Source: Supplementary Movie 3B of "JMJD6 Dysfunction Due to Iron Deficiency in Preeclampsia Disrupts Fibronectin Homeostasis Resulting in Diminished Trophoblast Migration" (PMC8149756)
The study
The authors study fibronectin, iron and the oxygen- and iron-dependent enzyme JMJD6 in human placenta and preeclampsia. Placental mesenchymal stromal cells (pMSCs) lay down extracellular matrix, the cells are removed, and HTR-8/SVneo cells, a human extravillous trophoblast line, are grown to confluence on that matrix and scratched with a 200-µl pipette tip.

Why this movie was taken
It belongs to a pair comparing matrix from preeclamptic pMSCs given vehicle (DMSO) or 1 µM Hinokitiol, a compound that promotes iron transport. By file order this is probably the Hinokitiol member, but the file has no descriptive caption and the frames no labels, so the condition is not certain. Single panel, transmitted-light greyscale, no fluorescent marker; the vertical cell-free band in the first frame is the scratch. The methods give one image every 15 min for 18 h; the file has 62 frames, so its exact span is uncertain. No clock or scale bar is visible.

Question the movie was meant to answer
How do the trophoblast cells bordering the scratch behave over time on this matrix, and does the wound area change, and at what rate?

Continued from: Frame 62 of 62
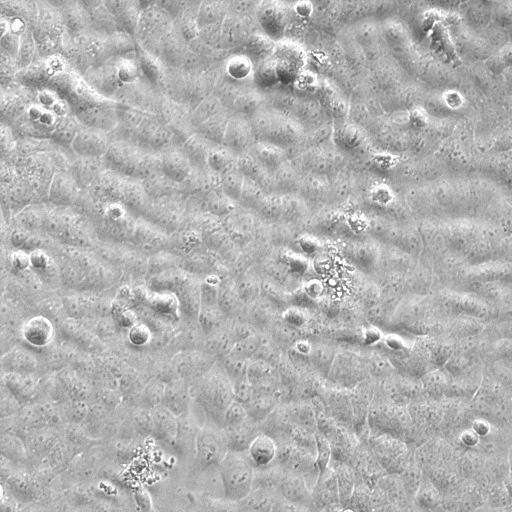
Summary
Trophoblasts bordering the scratch closed it by crawling and bridging while the sheet kept dividing. Times assume 15 min per frame, which the clocks in two other movies of this study show; if the 62 frames span 18 h, they are about 18% longer.

In the first hour the lane already lost about an eighth of its area, mostly on the torn margin, where re-spreading of cells disturbed by the tip probably contributes. By frame 14 (about 3.3 h) the two margins had advanced about equally beside the upper compact-side leader, but lower down the torn margin did nearly all the work. Some protrusions withdrew, probably because their adhesions held too little load. Leaders met and made a first bridge by frame 26 (6.3 h). Lamellae then filled the pocket below its arched rim. A burst of mitosis around frames 43–46 (10.5–11.3 h) rounded several border cells, but most daughters re-spread quickly. Second and third bridges formed by frames 50 and 55 (12.3 and 13.5 h), and their pockets filled or nearly filled. By frame 62 (15.3 h) only a small low opening remained, beside the remains of a dead border cell. Some cells died and others divided abnormally.

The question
The movie clearly shows that border cells migrate in and wound area falls strongly. Open area, as a range from texture measurement to tracing by eye, drops from 37–43% of the field (frame 1) to 23–29% (frame 14), 12–16% (frame 29), 5–7% (frame 43) and 2% or less (frame 62). Half the wound had closed by roughly frame 19–21, about 4.5–5 h. Loss was fastest at the start, about 5–6 percentage points per hour over the first 1.5 h, then about 3 until frame 29, 2 until frame 43 and 1 late, partly because less open front remained to advance.

Whether Hinokitiol changes the rate is not answered. The probable partner movie, also unlabelled, still has about 15% of its field open at its last frame, but it started from a wider scratch (about 60%). It lost no less area overall (about 45 points), and was faster in the first 3 h (about 17 points against 13) and slower from frame 13 to 31 (about 7 against 14). Starting width therefore explains part of the difference; one field per condition cannot settle the rest.

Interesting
1. Border and bridge cells divide without breaking the front (frames 14–17, 37–40, 46–50). Retraction fibres and neighbour contacts probably hold their place; in other cells integrins weaken matrix adhesion in mitosis but strengthen adhesion to neighbours [PMC10104879]. I am confident of the divisions but unsure how much they aid closure. Test: block cell-cycle entry and compare closure; image actin and adhesion reporters.

2. Some mitoses look abnormal: crossed bars give three bodies (frames 55–58), four bodies appear by frame 62, and an outsized sphere stays undivided from about frame 45. Two torn-side spheres stay round for about 9–10 h before collapsing, far longer than the two to four frames of most divisions, which fits arrest or damage. The large lower border cell fragments by frame 33, removing a potential leader. This could reflect instability of this SV40-immortalised line, phototoxicity, scratch injury or the matrix. Confidence is moderate. Test: chromosome and spindle markers plus a caspase reporter, on both matrices and at lower light dose.

3. Closure repeatedly goes by bridging, then filling beneath arched rims (frames 26–33, 50–58). The arches suggest actomyosin tension; the visible lamellae indicate crawling. In epithelial gaps, actomyosin cables are strongest at concave edges and lamellipodia favour convex ones [PMC4510701], which fits this mix. I am confident of the sequence, less so of the forces. Test: label myosin, cut the rim by laser, and inhibit Rac/Arp2/3 or myosin separately.

